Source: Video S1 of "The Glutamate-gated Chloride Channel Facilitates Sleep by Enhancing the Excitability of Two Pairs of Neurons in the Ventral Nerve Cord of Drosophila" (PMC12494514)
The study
The authors use RNAi, mutants, sleep recording and imaging in adult Drosophila to test what glutamate signalling, and the glutamate-gated chloride channel GluClα, do in sleep, and in which neurons.

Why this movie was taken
It belongs to a test of how 23E10 neurons of the ventral nerve cord (VNC) respond to glutamate. Brain and VNC were dissected from 3-5-day-old flies and imaged in saline on a Zeiss LSM 980; glutamate (5 mM on the label) was added near the cell body from a micropipette after a stable baseline. GCaMP7s reports calcium (brighter when calcium is higher), in false colour from 0 (dark blue) to 4095 (white). vGluT-Trojan-GAL80 limits the driver to VNC neurons. The label in the first frame is the control (Luciferin-RNAi), in the last frame GluClα-RNAi, so two recordings seem to be joined one after the other; where they switch is not stated. The red circle presumably marks the measured cell body. Frame interval, scale and moment of glutamate addition are not given for the movie.

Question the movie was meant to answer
Does calcium in these VNC neurons change when glutamate is added, and does the response differ between control and GluClα-RNAi?

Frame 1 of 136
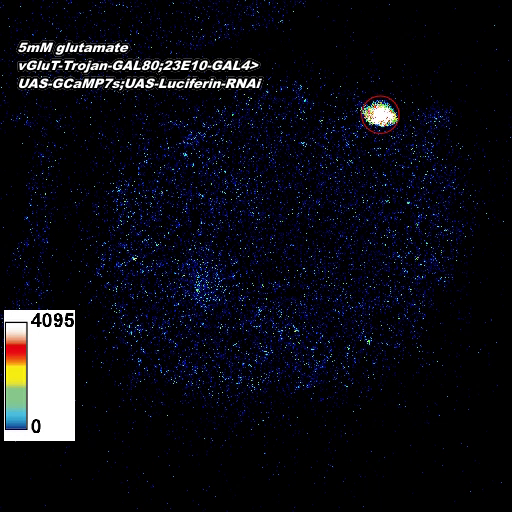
The movie follows one 23E10 neuron in a dissected, still-living ventral nerve cord, cut off from the fly's body and normal sensory input. Like most insect neurons it should be unipolar: the cell body sits in the outer rind and sends a single neurite into the neuropil, where most synapses lie. In other work the driver labels about 18 VNC neurons, of which two cholinergic cells in the metathoracic ganglion promote sleep while a pair of taste projection neurons beside them does not [PMC10013921]; which type this is cannot be told here. Glutamate can excite or inhibit in flies. Through GluClα it opens a chloride channel, which usually holds the membrane below threshold, closes voltage-gated calcium channels and lets pumps lower cytosolic calcium; through cation-permeable receptors it would raise calcium. Knocking down GluClα tests how much of the response depends on that channel, and this control RNAi neuron gives the reference.

At the start, the circled cell body already has a strong GCaMP7s signal, at the top of the scale across its middle and lower at its rim. Just beside it in the rind lies a very faint rounded patch, probably a second, much dimmer or out-of-focus cell; elsewhere the tissue gives only sparse speckle with no traceable neurite. The neuron is therefore probably at a substantial resting calcium level, perhaps firing spontaneously, although high reporter expression could look the same. Because the centre is saturated, a fall would show more readily than a further rise. Nothing yet indicates that glutamate has arrived.

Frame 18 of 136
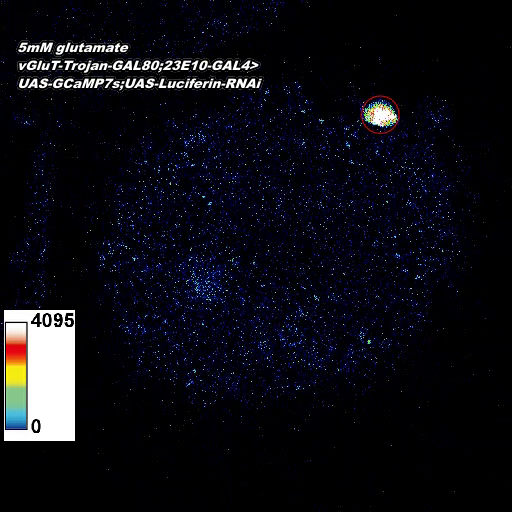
The control neuron is already losing calcium signal over this first stretch, so the flat baseline expected before glutamate is not what the recording shows. GCaMP7s at the top of the scale now covers roughly a quarter less of the circled soma than in the opening frames, and the unsaturated rim has dropped by about a seventh. The centre is still saturated, which makes the cell look steadier than it is. The fall begins with the first frames and has no step.

Calcium removal therefore seems to be slightly outpacing entry from the outset. Glutamate may have been given before or as this clip begins, with GluClα damping the cell's firing; or the fall may be reporter bleaching, slow focus change, or rundown and recovery from dissection, none of which needs glutamate.

A faint diffuse patch deeper in the ganglion stays in one place with little loss, so it is probably real weak fluorescence, perhaps an out-of-focus cell or neurites. Its near-constancy suggests that the soma's fall is more than a general dimming of the field.

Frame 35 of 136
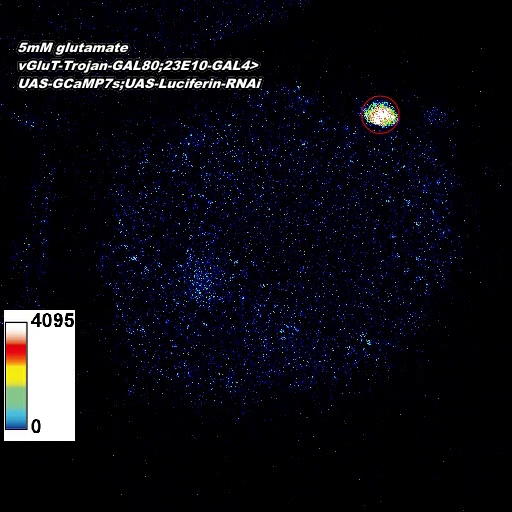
The control neuron keeps losing calcium signal at the same steady pace as before. By now GCaMP7s reaches the top of the scale over only about half of the area it did at the start, and the unsaturated rim is down by more than a quarter. The core is patchy and flickers along the way, and there is no abrupt drop of the kind a strong, fast chloride conductance might produce.

If the decline is real calcium, removal is outpacing entry, perhaps because spontaneous firing is slowing or because glutamate is already inhibiting the cell. Photobleaching or a slow focus drift could look the same. The soma stays in place with the same outline, which argues against sideways movement, and the faint patch deeper in the ganglion has barely changed, which argues mildly against uniform bleaching. Even so, a fall this even, with no change of pace, gives no sign of the moment when glutamate arrived. The neuron still has a high calcium signal.

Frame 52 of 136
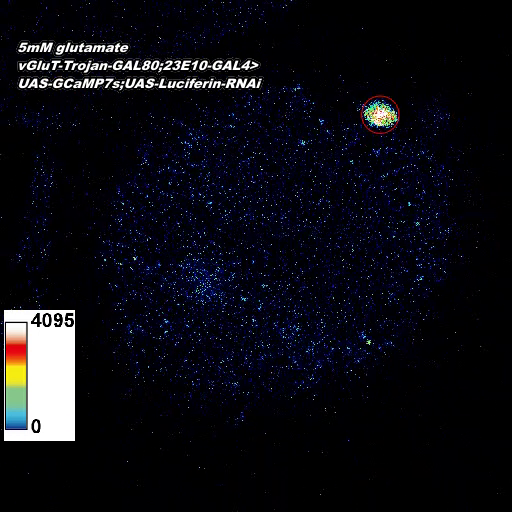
The control neuron's calcium signal has now clearly fallen, and it is still falling in the same gradual way. GCaMP7s at the top of the scale covers only about a quarter of its starting area, as a small, broken core, and the unsaturated rim is down by nearly 40%. Neighbouring frames flicker, but there is no step that could mark glutamate's arrival. The soma keeps its place and outline, so sideways movement is unlikely to explain it.

A slow fall would fit reduced firing, with less calcium entering through voltage-gated channels while pumps keep clearing it. Glutamate opening GluClα could produce that, but so could a gradual rundown of the dissected tissue or bleaching of the reporter. The faint patch deeper in the ganglion has lost under a tenth of its brightness, far less than the soma, so general dimming of the field cannot account for all of it; a bright, reporter-filled cell may bleach differently from weak background, however. The dim neighbouring patch in the rind is fading too. Nothing here suggests glutamate is exciting the cell.

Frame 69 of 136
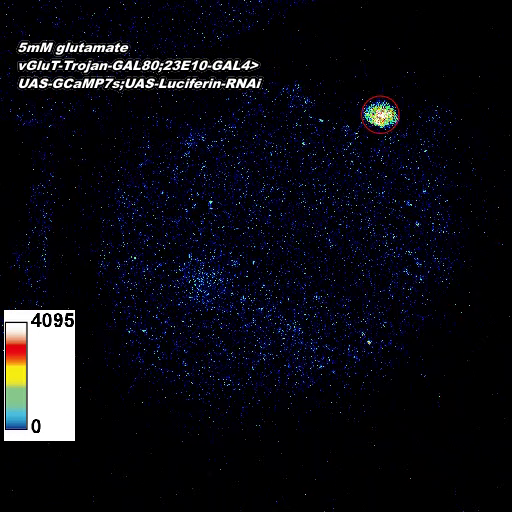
The control neuron's calcium signal continues down without slowing. GCaMP7s at the top of the scale is now thinly scattered through the middle of the circled soma, roughly an eighth of its starting area and about half of what remained at the last look, with intermediate levels filling most of the rest. The core flickers on the way and there is no sudden step, so I still can't say when glutamate reached the cell.

The steady course fits calcium clearance outpacing entry, as expected if firing is being damped rather than shut off at once. That could be GluClα-mediated inhibition, but the movie alone does not show it. The weak fluorescence deeper in the ganglion is down only by about a tenth, so uniform dimming is not the whole story. The faint neighbour in the rind, however, has lost around 40%, so whatever lowers the signal may not be confined to the circled neuron; glutamate could reach both cells, but bleaching or a focus change could affect both as well. No excitatory calcium rise is evident. The soma remains well above its surroundings, so the neuron is not clearly silenced, and the GluClα-RNAi comparison is still to come.

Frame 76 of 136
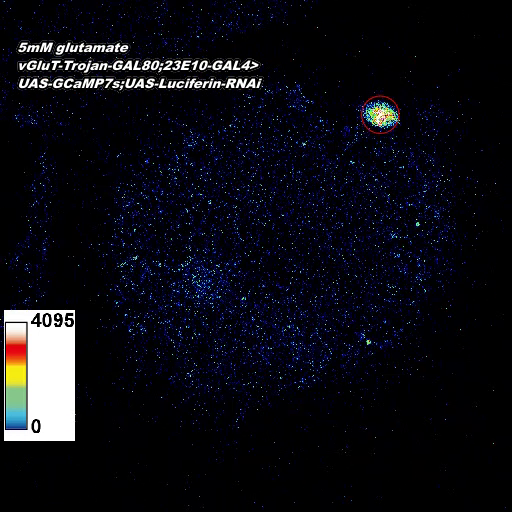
The control neuron shows no convincing levelling off over this short stretch: its calcium signal flickers between frames and ends at the lowest levels of the recording. GCaMP7s at the top of the scale is down to less than a tenth of its starting area in the last frames. The unsaturated parts of the soma, which saturation cannot flatter, are at roughly half their opening level.

Over the whole control recording the soma's fall is close to a straight line, from the first frames to the last. A response to glutamate added part-way through should have bent that line, so either glutamate was acting from the start of the clip or something gradual, such as bleaching, focus change or rundown, contributes much of the fall. If GluClα is responsible, the inhibition is slow and still incomplete, because the cell remains well above its surroundings. The weak patch deeper in the ganglion is unchanged over this stretch, with no sign of a wider calcium response there.

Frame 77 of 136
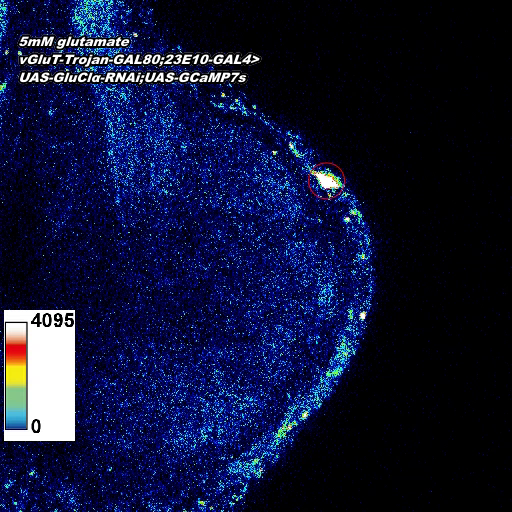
The movie now changes animals: this is a 23E10 neuron with GluClα knocked down, in another nerve cord, so the jump in GCaMP7s is not a calcium response. The control recording ended with its neuron's signal substantially below where it began, nearly all of its saturated core gone and its unsaturated rim at about half, yet without clear silencing or any excitation.

The knockdown soma lies in the thin rind at the ganglion's edge and is saturated through almost its whole core. It tapers at one end along the rind, perhaps where the neurite leaves. Losing an inhibitory chloride channel could raise resting calcium, but the surrounding tissue is brighter too, so expression, focal depth or detector settings may differ, and the two starting levels cannot be compared.

Each cell must be judged against its own baseline. If GluClα caused the control's decline, this neuron should fall less or even rise; bleaching or rundown should lower it as well. Saturation will hide a rise in the core, so the unsaturated rim is the place to look for change.

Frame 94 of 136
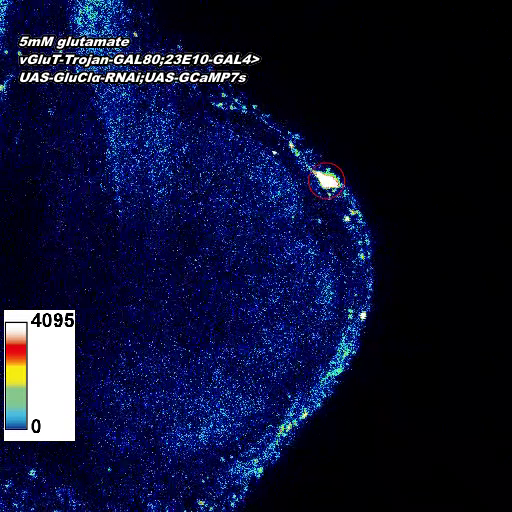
The GluClα-knockdown neuron keeps its calcium high with no detectable change. GCaMP7s stays at the top of the scale through nearly the whole circled soma, the unsaturated rim holds its level, and the tapering end along the rind is just as bright. The cell also keeps its place and outline, so a loss of focus is unlikely to be hiding a response. The movie doesn't mark delivery, so this may be baseline or may already include glutamate.

The steadiness is already a modest contrast with the control, whose saturated core had shrunk by about a quarter, and its rim by about a seventh, over the same number of opening frames. If the two clips were recorded and timed alike, the knockdown cell lacks whatever was lowering the control's signal. The core is weak evidence, because this soma is more completely saturated and calcium could rise unseen; the steady rim is better evidence against a fall. The dimmer rind cells and the neuropil show no lasting rise, only a slight softening of background speckle of the sort video compression can produce, so there is no sign of a wider calcium response in the ganglion.

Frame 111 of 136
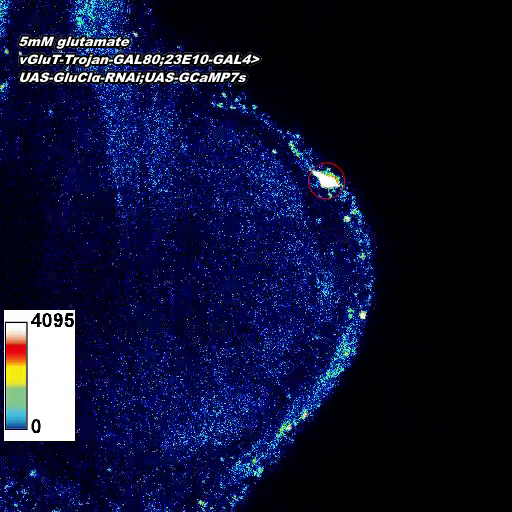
The GluClα-knockdown neuron still shows no detectable fall in calcium. GCaMP7s stays at the top of the scale through nearly all of the circled soma, and the small changes along its edge and tapering end come and go like flicker. At about the same number of frames into its recording, the control soma had lost nearly half of its saturated core. If timing and glutamate delivery match, which the movie does not state, this difference is in the direction expected if GluClα normally lets glutamate damp these cells.

The more saturated core could hide a rise, and on its own could hide a modest fall. The unsaturated rim is a better guide: it has changed by no more than its flicker here, whereas the control's rim was down by more than a quarter. Steadiness also means that this preparation is bleaching little, which makes bleaching a weaker excuse for the control unless the two were lit differently. The fainter rind cells and the neuropil also hold steady apart from speckle, so there is no evidence of a wider response in the ganglion.

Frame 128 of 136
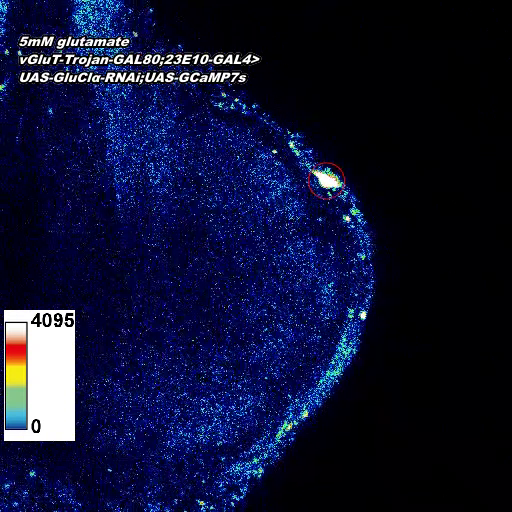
The GluClα-knockdown neuron still holds its calcium high, with no detectable response to glutamate, if glutamate has reached it by now. GCaMP7s stays at the top of the scale across the soma and into its tapering end, and the narrow unsaturated rim only flickers.

At a similar number of frames into its recording, the control soma had lost about three quarters of its saturated core and nearly 40% of its rim signal, while this neuron's rim is within a few per cent of its start. The contrast is now plain. It fits a neuron that lacks enough GluClα for glutamate to clamp its membrane and reduce calcium entry, so that entry and pumping stay balanced. Because the rim is not saturated, a fall as large as the control's should have shown there, provided its light comes mainly from this soma; a rise in the core could still be hidden. With one cell per genotype, unmarked delivery and possibly different illumination or focal depth, the cause of the difference stays open. The rest of the ganglion shows only changing speckle, with no spreading calcium response.

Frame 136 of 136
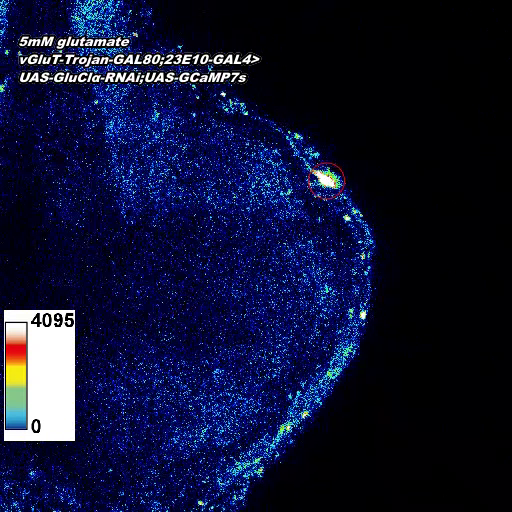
The GluClα-knockdown neuron ends with its calcium still high, but its GCaMP7s signal dips slightly at the very end. The soma's saturated core narrows in the last couple of frames, with intermediate levels along the side facing the ganglion's outer edge, while the tapering end stays at the top of the scale. Patches in the rind and neuropil change at the same time, so a slight tissue or focus shift is a likely cause. A real fall in calcium is possible, but there are no later frames to show whether it lasts.

This slightly weakens the earlier contrast, because the knockdown signal is no longer entirely flat. The control's loss was still earlier and more sustained, which fits GluClα letting glutamate damp these cells. With one saturated neuron per genotype and no marked delivery, the movie suggests that difference but cannot establish it. Neither neuron shows a clear excitatory rise, though saturation could hide one.

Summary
VNC 23E10 neurons balance calcium entry, probably driven by firing or depolarisation, against removal by pumps. If glutamate opens GluClα, chloride current should usually hold the membrane below threshold and let calcium fall. The movie joins two recordings. Its times can be given only as frames, because neither the interval nor glutamate delivery is marked.

The control neuron begins with GCaMP7s saturated across its core, and its signal falls from the first frames on, almost in a straight line, with no plateau, step or convincing levelling off. The saturated area is down by about a quarter at frame 18, half at 35, three quarters at 52 and more than nine tenths by 76; the unsaturated rim roughly halves. The soma is still well above the surrounding tissue.

From frame 77, a GluClα-knockdown neuron in another nerve cord stays almost fully saturated, with a steady rim, through frame 128. Its core narrows by about a quarter only in frames 134–136, when the nearby tissue pattern also shifts, so slight movement or refocusing probably contributes. Neither neuron shows a clear calcium rise, and neither is clearly silenced.

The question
The movie answers partly. The control neuron's calcium signal falls (compare frames 1, 35 and 76), while the knockdown neuron's holds through frames 77–128 and dips by 136. That difference is in the direction expected if GluClα lets glutamate inhibit these cells. Saturation is unlikely to hide an equal fall in the knockdown cell: after about 55 frames its unsaturated rim is within a few per cent of its start, while the control's is down by about 40%. A rise could be hidden in either core.

It does not show that glutamate caused the fall. Delivery is unmarked, no stable baseline or change of slope appears, and bleaching, focus drift or tissue rundown remain possible. In the paper's companion recordings at 10 and 20 mM the control falls again, but the knockdown neuron, less saturated there, also falls by about a third, more slowly per frame. So a knockdown cell is not immune to the decline. With one neuron per genotype, the movie suggests a GluClα-dependent component but cannot establish it.

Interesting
1. Both neurons start with a very strong GCaMP7s signal although the nerve cord is isolated. They may fire spontaneously, or dissection may have depolarised them; high reporter expression could look the same. I am confident of the signal, not of its cause. Patch recording, tetrodotoxin and a calcium-insensitive co-reporter would separate these.

2. The control's decline is slow, even and incomplete. The same-looking nerve cord starts close to saturation in the 5, 10 and 20 mM recordings and fades in each, so the signal seems to recover between them, which argues against permanent bleaching alone; refocusing or changed settings could mimic recovery. A much fainter neighbour in the rind fades too. Confidence is low to moderate. Timed puffs with a dye, vehicle controls, washout and unsaturated imaging would test this.

3. At frames 134–136 the knockdown neuron's signal is lower along its outer side, while its tapering end stays saturated. The taper may be the start of the neurite, since a faint strand continues from it along the rind, with calcium handled differently from the soma, but a focus shift is at least as likely. Confidence is low. Fast volumetric imaging with a membrane marker would show whether it is a neurite and whether the difference is real.

